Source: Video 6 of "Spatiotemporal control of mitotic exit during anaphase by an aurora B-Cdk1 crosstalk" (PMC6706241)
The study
The authors ask what controls when cells leave mitosis, meaning chromosome decondensation and re-formation of the nuclear envelope. They film dividing Drosophila, mouse and human cells and test the roles of Cyclin B1 breakdown and of the kinases Cdk1 and Aurora B with inhibitors and other perturbations.

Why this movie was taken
It tests proteasome inhibition alone; in companion movies a kinase inhibitor is added afterwards. A live human U2OS cell stably expresses H2B-GFP (chromosomes, shown in magenta) and mCherry-α-tubulin (microtubules, shown in green); the display colours do not match the fluorophore names. The proteasome inhibitor MG132 (20 µM) was added at anaphase onset; the methods say 1–2 min before or at onset. Spinning-disc confocal, 37°C, z-stacks with 1 µm steps, one time point per minute. Single panel. The printed clock is h:min, from 00:00 to 09:17. No scale bar. Parts of other cells may be in the field.

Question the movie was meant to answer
How do the chromosomes and microtubules behave over the following hours when the proteasome is inhibited at anaphase onset?

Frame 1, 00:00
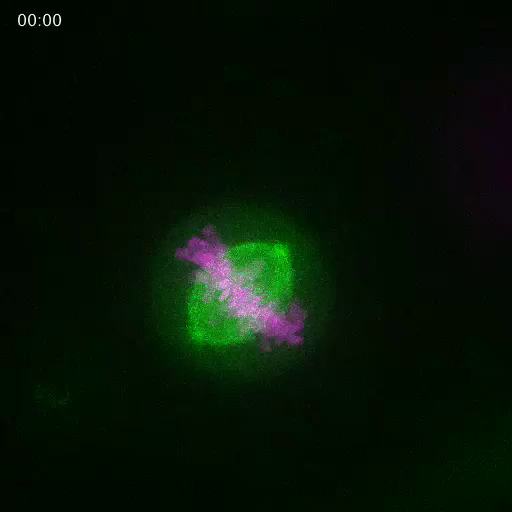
This human cell is at the end of metaphase, with its chromosomes held on a bipolar spindle and the sister chromatids not yet visibly separated. H2B-GFP shows condensed chromosomes in one compact plate across the spindle equator, with some chromatin projecting beyond the spindle's edges. mCherry-α-tubulin marks two half-spindles focused toward opposite poles, while the fainter haze of unpolymerised tubulin fills a rounded, mitotic cell body with no sign of a nucleus excluding it.

In normal mitosis, once kinetochores are attached and the checkpoint is satisfied, APC/C-Cdc20 tags securin and Cyclin B1 with ubiquitin and the proteasome destroys them. Securin loss frees separase to cut cohesin, so sisters part; Cyclin B1 loss lowers Cdk1 activity, letting phosphatases reverse its phosphorylations so that chromosomes decondense, the nuclear envelope re-forms and the spindle is remodelled for cytokinesis.

MG132 blocks the proteasome, and here its timing matters. Added this late, it should come after enough securin has gone for sisters to separate, yet preserve whatever Cyclin B1 remains. The test is whether that remnant can hold the cell in a mitotic state after separation. The intact plate fits addition just before anaphase, though neither marker reports Cyclin B1 or Cdk1 activity directly.

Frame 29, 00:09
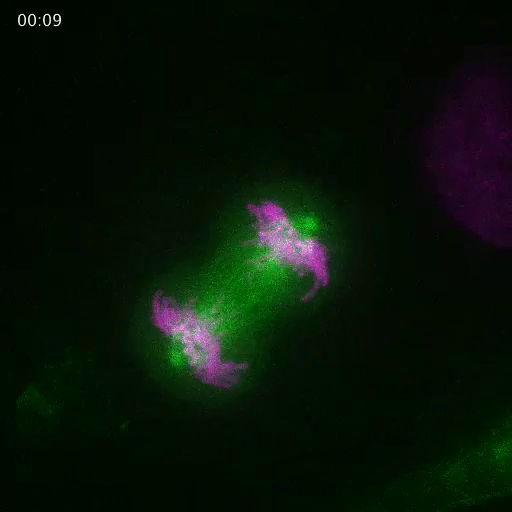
The sister chromatids have separated and completed much of their poleward journey, so enough securin had evidently been destroyed for separase to cut cohesin, despite the MG132. The plate is still intact at 00:03 and split by 00:05, supporting the late-metaphase reading; the clock does not show when the drug went in.

Two movements overlap. In anaphase A, kinetochore microtubules shorten: the distance from chromosomes to their pole falls by about a third, leaving small tubulin foci beside the chromatids, whose arms trail behind. In anaphase B, the poles move apart to about one and a half times their starting distance, roughly two-thirds of it by 00:06. By 00:08 microtubules span the once sparse gap, probably as a central spindle bundled by PRC1 and kinesins. Its assembly suggests Cdk1 activity has fallen at least partly.

Cytokinesis is also beginning. The cell has elongated by about a quarter, and a shallow furrow indents both sides over the central spindle, leaving the waist roughly a tenth narrower than the two lobes. H2B-GFP remains condensed, unlike in the neighbour's smooth interphase nucleus. At this early stage, that does not yet show an exit block.

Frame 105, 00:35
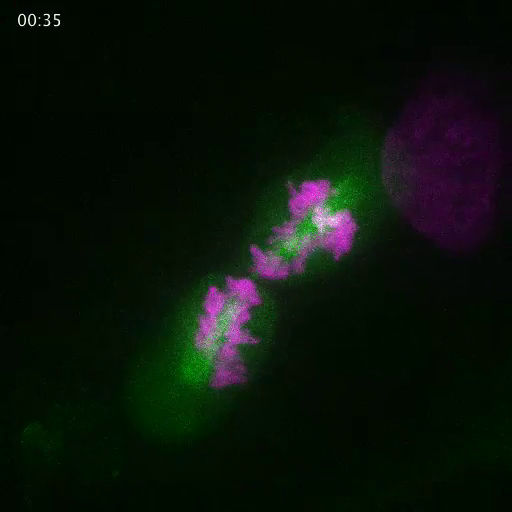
The cell has pinched in two, yet both daughters keep mitotic chromosomes: cytokinesis has gone ahead without nuclear exit. The shallow furrow of 00:09 deepens quickly, and by 00:11 the central spindle is squeezed into one dense bundle between two rounded bodies. That bundle thins steadily and is no longer seen at 00:35, through disassembly or loss from the imaged planes; abscission cannot be judged.

About half an hour after separation, when untreated cells would normally be well into decondensation, H2B-GFP still shows knobbly, condensed chromosomes, and no smooth nucleus has formed. This now supports a block, probably because preserved Cyclin B1 keeps Cdk1 partly active: low enough for furrowing, too high for nuclear reassembly.

Each daughter retains a tubulin focus on its outer side, but microtubules now extend among the chromosomes, which spread from a transverse plate along the division axis toward the cleft. The two chromosome masses come about 15% closer by 00:32 while the cell bodies lengthen away from each other, so the chromosomes move within the cells, partly reversing anaphase A. The chromokinesin KIF22 is a good candidate: Cdk1-Cyclin B phosphorylation switches on its push away from the poles, and keeping it active in anaphase sends chromosomes back toward the spindle centre in human cells (PMC9302971). Nothing here reports KIF22.

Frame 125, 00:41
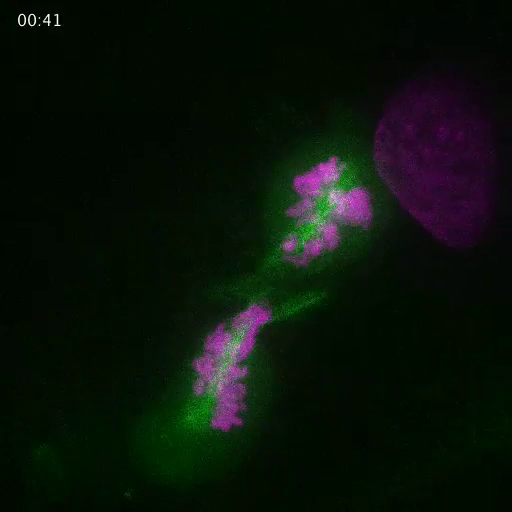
The two daughters are now moving apart and sending out protrusions at the cleft, while their chromosomes stay mitotic. Between 00:35 and 00:41 each daughter's chromosomes and tubulin-rich cytoplasm shift outward together, widening a gap that was almost closed, so most of this looks like whole-cell movement rather than renewed anaphase. From 00:38, thin tubulin-containing extensions grow sideways beside the cleft, and one becomes a distinct blade by 00:41. They are probably early respreading and traction on the substrate, as daughters normally do after cytokinesis, though cytoplasm squeezed from the cleft could look similar. If it is respreading, cortex and adhesions are leaving mitosis while chromatin is not.

H2B-GFP remains lobed and condensed, with no smooth nuclear outline, strengthening the case for a block. In the daughter farther from the interphase neighbour, chromosomes flank a long microtubule bundle. In the other, the cleft-facing chromosomes draw back and bunch up, so motors and microtubules are probably still repositioning them.

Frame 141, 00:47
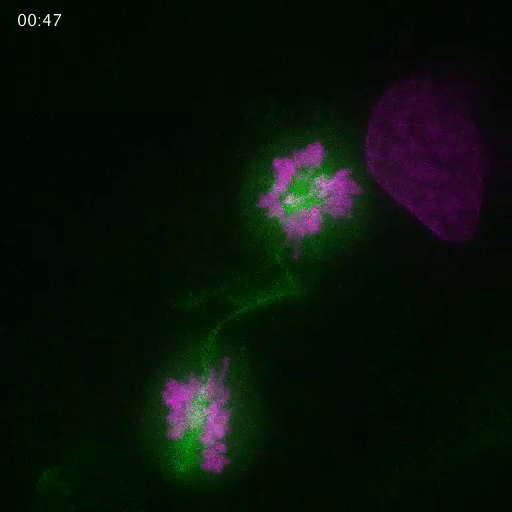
The daughters are rounding up and pulling apart while still mitotic, and each is arranging its chromosomes around microtubules. The far daughter's tubulin-rich cytoplasm, stretched outward at 00:41, gathers into a compact, rounded body. A thin tubulin-containing strand lengthens between the daughters, probably the uncut intercellular bridge, though retraction fibres could look similar. The cleft blade becomes continuous with this strand, so my earlier respreading reading is weakened; persistent Cdk1 activity, which promotes rounding, fits better.

In the daughter beside the interphase neighbour, the chromosomes change from an elongated group into a rosette around a tubulin-rich centre by 00:45–00:47. This resembles a monopolar spindle, expected if each daughter inherited one centrosome: chromosome arms are probably pushed outward by chromokinesins while single kinetochores, lacking a sister, cannot biorient.

In the other daughter, a chromatin tip is drawn toward the strand until about 00:44, then largely withdraws as its chromosomes shorten into two rows flanking microtubules. H2B-GFP remains condensed.

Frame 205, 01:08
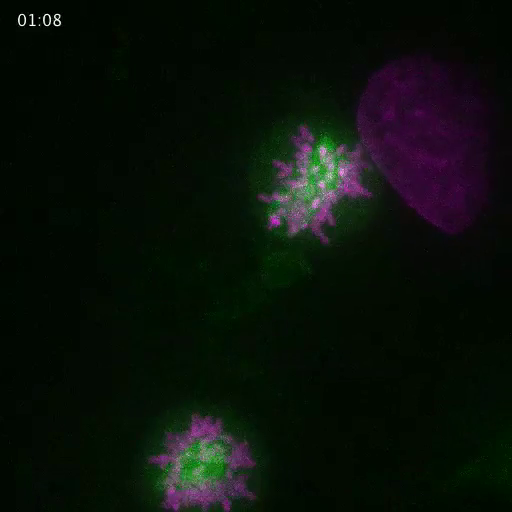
Both daughters now hold their chromosomes in prometaphase-like arrays, more than an hour into the movie, so they are moving further from nuclear reassembly. The far daughter follows its sister: its two chromatin rows open into a ring around a tubulin-rich centre between 00:50 and 00:54, and this is radial by 01:01. Two independent rosettes strengthen the monopolar reading, although neither pole can be resolved at first.

The chromosomes also individualise. Lumpy H2B-GFP clusters give way to slender, separate arms pointing outward, first in the daughter beside the interphase nucleus, by 00:57. In normal exit, chromosomes clump before a nucleus forms; this reversal suggests that Cdk1 activity is high or rising, perhaps because newly made Cyclin B1 cannot be degraded. By 01:08 that daughter's microtubules form an elongated band with a distinct focus at one end, and its chromosomes are less evenly radial, so its array is probably reorganising along an axis.

The strand between the daughters dims sharply by about 01:01 as they move apart, but a weak tubulin-containing remnant stays attached beside the daughter next to the interphase nucleus. Its microtubules probably disassembled, while some membrane connection may survive; abscission remains unproven.

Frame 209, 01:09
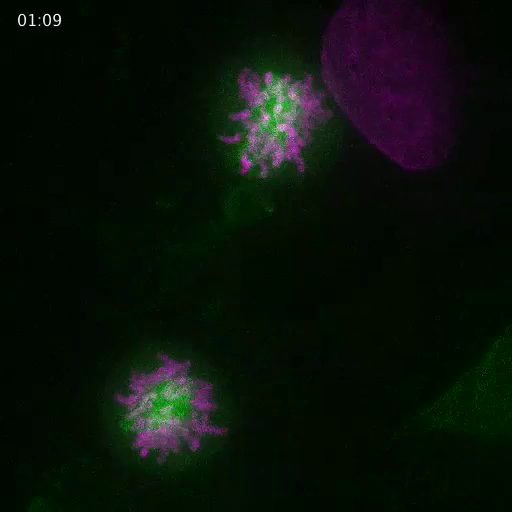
Both daughters simply hold their mitotic state over this minute. The sisters and the interphase nucleus shift together by the same amount, so the field was probably repositioned; neither daughter migrated, and the distance between them is unchanged. The far daughter is now fully in view: its chromosomes form a complete rosette around a tubulin-rich centre, inside a round halo of soluble tubulin, as expected of a rounded mitotic cell without a nucleus.

H2B-GFP still marks separate, rod-like arms in both, with no sign of decondensation. In the daughter beside the interphase nucleus, the microtubule array stays elongated, focused at one end and splayed at the other, and its axis has turned a little. The lengthening seen at 01:08 therefore persists, so it is unlikely to be a passing fluctuation; the array may be starting to sort into two ends, although only one focus is clear. Individual chromosomes are probably still being jostled by motors and microtubule turnover.

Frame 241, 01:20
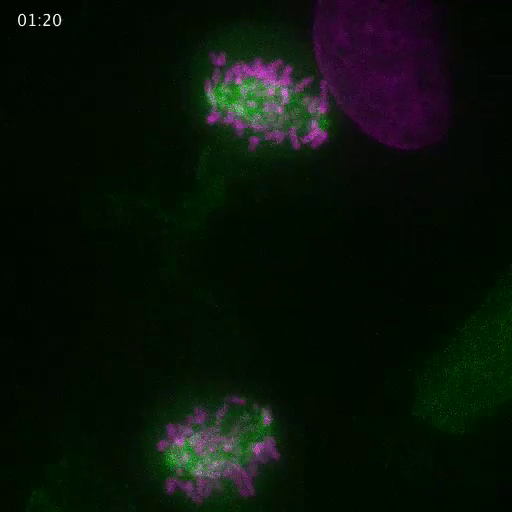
Both daughters turn their rosettes into elongated, apparently bipolar spindles, so the arrest is remodelling rather than static. In the daughter beside the interphase nucleus, the microtubule band arches between two ends from 01:10 to 01:15, then the whole array straightens and swings closer to perpendicular to its former axis, mostly within a minute or two after 01:16, possibly through cortical dynein pulling on astral microtubules. Its sister stays radial until about 01:13, then lengthens by 01:16, with tubulin near both ends.

The second pole probably comes from the two centrioles of each inherited centrosome disengaging. Separase and PLK1 drive that step in other human cells, and it can happen in mitosis without exit (PMC5474744); motor-driven sorting without centrosomes could also split the array.

The chromosomes form no plate here: short H2B-GFP rods lie along the spindle's flanks and around its ends. That suits single chromatids, which lack a sister kinetochore to face the other pole, though a new spindle might simply not have aligned them yet. They remain condensed, with no sign of nuclear reassembly. The daughters also drift about 15% farther apart.

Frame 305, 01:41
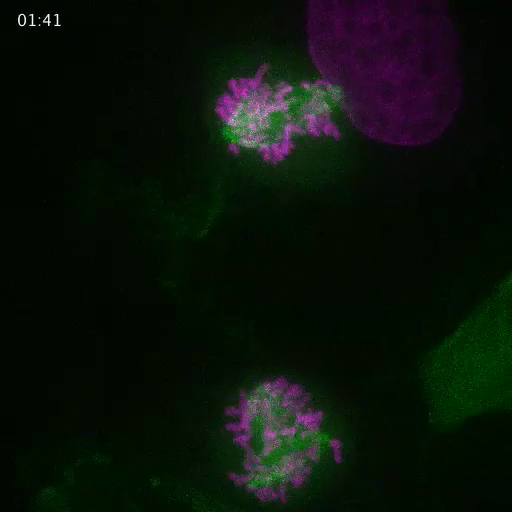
Both daughters keep active spindles but cannot settle on a stable shape, so Cdk1-dependent mitosis probably persists without its usual metaphase end point. In the daughter beside the interphase nucleus, the elongated array shortens by 01:31. A tubulin-rich end then pushes out beyond the chromosomes from 01:34 to 01:38, and by 01:41 this arm lies against the neighbouring nucleus, dividing the chromosomes into a large and a small group joined by a narrow waist. That looks like a pole being driven outward and swung by motors, probably kinesin-5 sliding and cortical dynein, rather than a second anaphase, since there was no plate to split. Tubulin stays concentrated at both ends, so its spindle is still bipolar but its axis is not held.

The far daughter becomes compact at 01:27, broadens, and ends elongated across its former axis, with a microtubule bundle reaching sideways to a lone chromosome. An extra pole is possible, as is tilt. Single chromatids cannot link opposite poles and steady the axis by tension, which may explain the restlessness. The cells meanwhile stop parting and come about 10% closer. H2B-GFP rods remain condensed.

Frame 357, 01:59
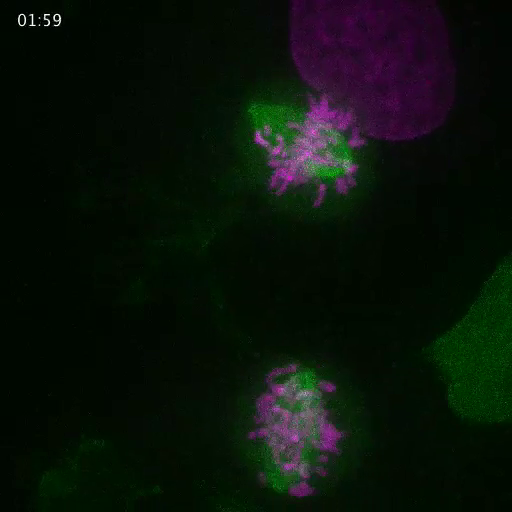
Both daughters keep spindle motors working two hours in, but their spindles turn instead of holding an axis. In the daughter beside the interphase nucleus, the small chromosome group largely rejoins the main mass by 01:47, leaving a tubulin-rich pole with few chromosomes. This supports pole movement rather than a second anaphase. From 01:44 to 01:59 that pole sweeps away from the neighbouring nucleus through well over 90°, while the opposite tubulin focus shifts the other way, so the whole spindle probably rotates, perhaps driven by cortical dynein on astral microtubules. The lopsided chromosome load fits single chromatids attaching to one pole or the other without opposing tension.

The far daughter is triangular at 01:44 and broad at 01:53, then elongates toward its sister by 01:59 with tubulin at both ends; tumbling or a short-lived extra pole could explain this. H2B-GFP rods remain condensed and separate in both.

The sisters come roughly another seventh closer. By 01:58 a faint, curved tubulin-containing thread runs from the far daughter to the remnant beside its sister, so some connection survives, either a stretched intercellular bridge or a retraction fibre.

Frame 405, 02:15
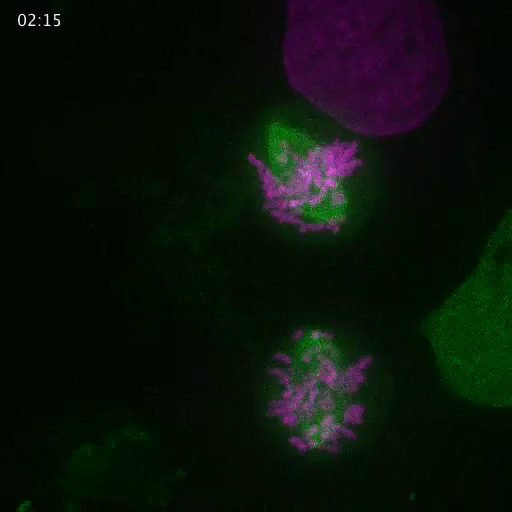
Both daughters remain mitotic, and the far one now shows clearly that its bipolar spindle can rotate as a unit. Its long axis tips away from its sister by 02:01, lies crosswise from 02:04 to 02:07 with tubulin near both ends, then continues the same way through 02:09 and points toward the sister again by 02:15, roughly a half turn in 16 minutes. Its earlier shape changes therefore probably reflect rotation and tilt more than an extra pole. Cortical dynein pulling on astral microtubules is a likely driver, unopposed by a metaphase plate or stable cortical anchoring.

The sister's spindle turns only modestly and keeps its chromosome-poor pole, with condensed rods splayed beside it and around the opposite pole, consistent with single chromatids lacking balanced tension.

The daughters also draw closer by about a fifth, carrying their soluble tubulin halos. The faint tubulin-containing thread still joins the far daughter to the remnant beside its sister through about 02:10. Its curve gives no sign of tension, so it shows a lasting connection but does not prove that it pulls the cells together. H2B-GFP shows no decondensation.

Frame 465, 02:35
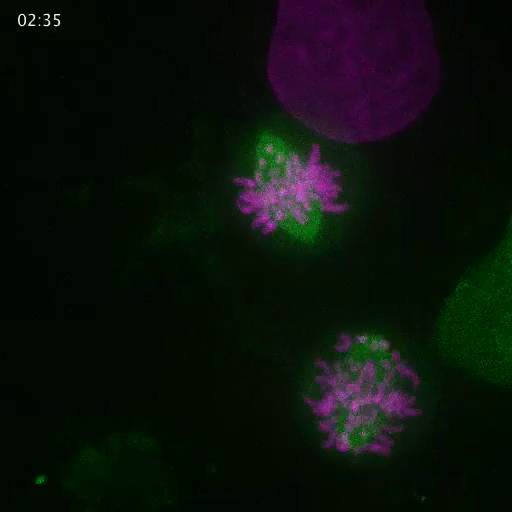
Both daughters remain in mitosis, and the one beside the interphase nucleus is now gathering its chromosomes toward the spindle equator. Condensed rods clear from around its sister-facing pole between 02:28 and 02:35, leaving a ragged belt between two tubulin-rich ends, with a few chromatids still near the other pole. Chromokinesins probably push arms off the poles, and a single kinetochore may be held by microtubules from both sides (merotelic attachment); tilt may sharpen the effect. Single chromatids can therefore be brought toward the equator, though no tight plate is evident.

The far daughter's spindle makes roughly another half turn, in the same sense as before, passing crosswise at 02:21, then slowing after 02:25 and lying nearly lengthwise again at 02:35. The cell also shifts sideways with its tubulin halo, so whole-cell turning could contribute alongside cortical dynein. The daughters' approach has stopped, so continuous pulling together looks unlikely. H2B-GFP shows no decondensation.

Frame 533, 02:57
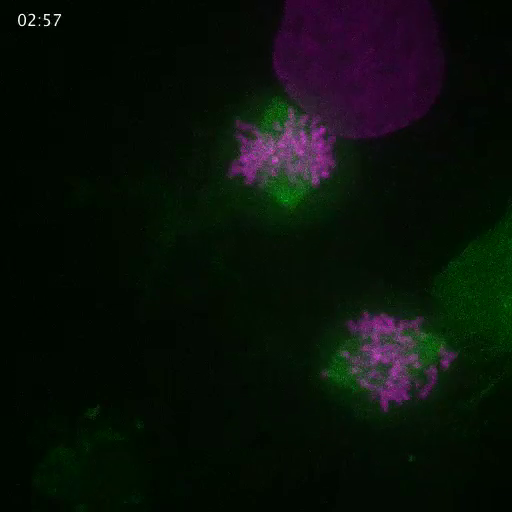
Both daughters now push or pull most of their chromatids toward the spindle equator, but neither holds a tight metaphase plate. In the daughter beside the interphase nucleus, the belt narrows from 02:38 to 02:46 between two tubulin-rich ends, then broadens again by 02:57. This extends the gathering seen at 02:35. Chromokinesins and merotelic attachments could centre single chromatids, but without a sister kinetochore to balance tension those positions would be easily lost; tilt may account for part of the widening.

The far daughter follows. At 02:38 its sister-facing pole projects with a cap of chromatids, then its spindle shortens, probably tilting, and swings to lie crosswise by 02:50. It stays near that orientation through 02:57, while the cap disperses and most chromatin forms a broad belt, with a few rods left around one pole. Continued dynein pulling is a likely cause of the turn.

H2B-GFP remains in discrete, condensed rods, so after nearly three hours neither daughter shows nuclear reassembly or a second anaphase.

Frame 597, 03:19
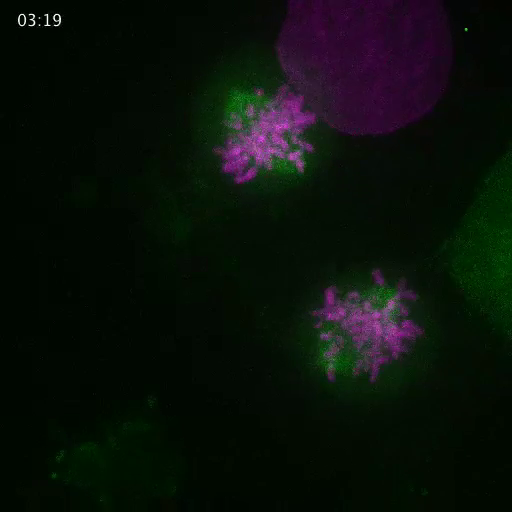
Both daughters keep shuffling their chromatids between a belt and a looser array, so more than three hours in, their spindles still generate force but do not lock into metaphase. In the daughter beside the interphase nucleus, the belt stays broad through 03:04, then clears from two tubulin-rich poles at 03:08 and is most plate-like at 03:15. By 03:19 its poles have tilted and the rods spread again. This strengthens the idea that single chromatids can be centred, probably by chromokinesins and merotelic attachment, but only unstably.

The far daughter loses its belt: at 03:08 rods ring an off-centre tubulin mass, probably a pole tipped toward the viewer. Its spindle rocks one way until about 03:12, then back past its starting orientation by 03:19, with rods splayed near both poles. That reversal suggests fluctuating cortical dynein pulls rather than steady rotation. After 03:15 the spindle also moves off-centre toward its sister inside the soluble tubulin halo, while the distance between the cell bodies barely changes, as uneven cortical pulling would do. H2B-GFP rods remain condensed, with no nuclear reassembly.

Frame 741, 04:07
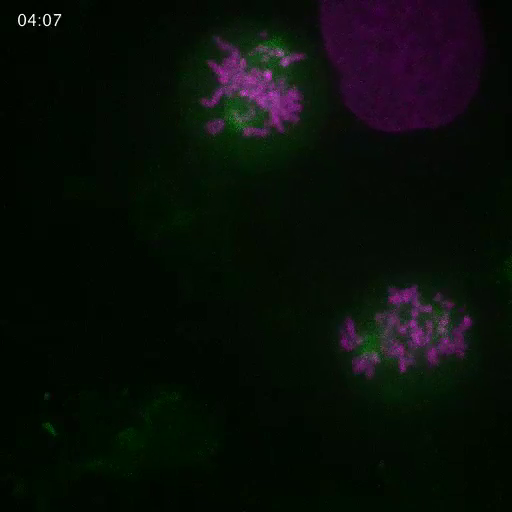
Both daughters remain in mitosis past four hours, and the better-organised one can now rebuild a belt of chromatids repeatedly without holding it. In the daughter beside the interphase nucleus, the spindle axis swings back and forth, and H2B-GFP rods form their sharpest belt by 03:59, with small groups left near both tubulin-rich poles. By 04:07 the belt persists but more rods surround the poles. This fits chromokinesins and merotelic attachments centring single chromatids while losses continue toward either pole.

The far daughter's spindle also keeps changing direction. It is lengthwise at 03:27, but by 04:07 lies crosswise, its rods in loose clusters with no clear belt. Weak or unbalanced attachments could disperse them, but this daughter's H2B-GFP signal also falls by about a quarter after 03:40, so part of it has probably left the imaged planes and some rods may simply be missing.

The first daughter leaves the neighbouring nucleus after 03:35, and the sisters end about a quarter farther apart, probably because rounded cells adhere weakly. That argues against a bridge steadily drawing them together. Chromatids remain condensed, with no nuclear reassembly.

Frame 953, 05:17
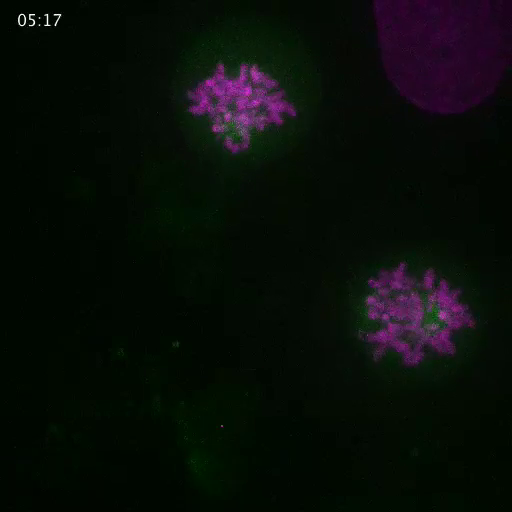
Both daughters are still mitotic after five hours, and each loses and regains the look of a bipolar spindle. The daughter nearer the interphase nucleus first organises well: at 04:18 it has a clear chromatid belt between two strong tubulin foci. Its axis then swings until one pole faces its sister by 04:30, with a few rods still beyond that pole. By 04:50 its chromatids form a rosette around a single tubulin mass; a faint second focus returns on the opposite side at 05:10 to 05:14, and by 05:17 one weak focus near the edge dominates again.

The far daughter's spindle turns lengthwise by 04:30 and looks compact by 04:42. It shows two clear tubulin foci again from 04:51 to about 05:10, then a rosette around the stronger one by 05:15. Its H2B-GFP signal, low since about 04:07, recovers over 04:50 to 05:12, so part of its compaction and broadening is probably chromatin leaving and re-entering the imaged planes.

Reappearing second foci favour intact spindles tipped toward the viewer over monopolar collapse, though some shortening as kinesin-5 loses to inward forces remains possible. H2B-GFP rods remain condensed without a nuclear outline, so compaction is not nuclear reassembly. This fits continued Cdk1 activity, though neither marker measures it.

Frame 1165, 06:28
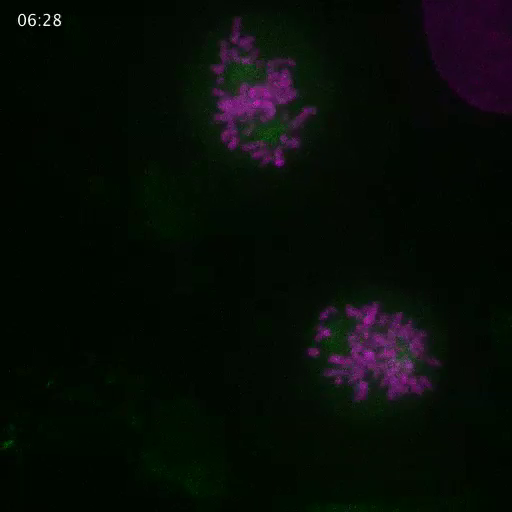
Both daughters regain clear bipolar spindles after the 05:17 compaction and remain mitotic more than six hours in, so that compaction was not monopolar collapse. In the daughter nearer the interphase nucleus, tubulin-rich poles flank a chromatid belt by 05:41, two poles are still plain at 05:59, the rods form a compact rosette around one tubulin mass from about 06:05 to 06:14, and two poles with a belt reappear by 06:20. Tipping of an intact spindle probably explains the short rosette, though shortening and re-extension by opposing motors remains possible. Rods persist around both poles, as expected if single chromatids are centred only weakly.

The far daughter slides sideways, partly out of view, around 05:24 to 05:34. It then moves away from its sister quickly, so that between about 05:38 and 05:45 the cells reach roughly a third more than their earlier separation, and returns by 06:28. From 05:41 to 06:16 its spindle keeps a steadier, tilted axis: few chromatids surround the sister-facing pole and most crowd the middle and opposite end. Such excursions suit a rounded, weakly adherent cell, perhaps tethered by retraction fibres.

H2B-GFP rods stay condensed, without a nuclear outline.

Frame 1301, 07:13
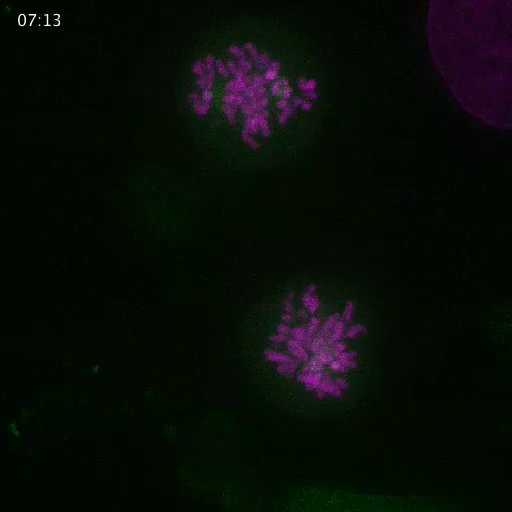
Both daughters still run active spindles past seven hours, and the one nearer the interphase nucleus now turns its spindle steadily in one direction instead of rocking. Its small polar cap of chromatids, at the end away from its sister at 06:28, lies sideways by 06:43, faces the sister by 06:58 and points toward the interphase nucleus by 07:13. That is roughly two-thirds of a turn at a fairly even pace of 5 to 6° per minute, while the cell body barely moves. Cap, chromatid belt and opposite polar group stay together, so the spindle turns as a unit. Cortical dynein is a likely driver, although the whole cell could be rolling.

The far daughter's spindle turns more slowly, and the opposite way. Its chromatid-poor pole is distinct until about 06:51, then fades as the array shortens into a rosette around one off-centre tubulin mass by 07:13. After the earlier recoveries, tipping of an intact spindle probably explains this, though true shortening remains possible.

H2B-GFP rods stay separate and condensed, with no nuclear reassembly.

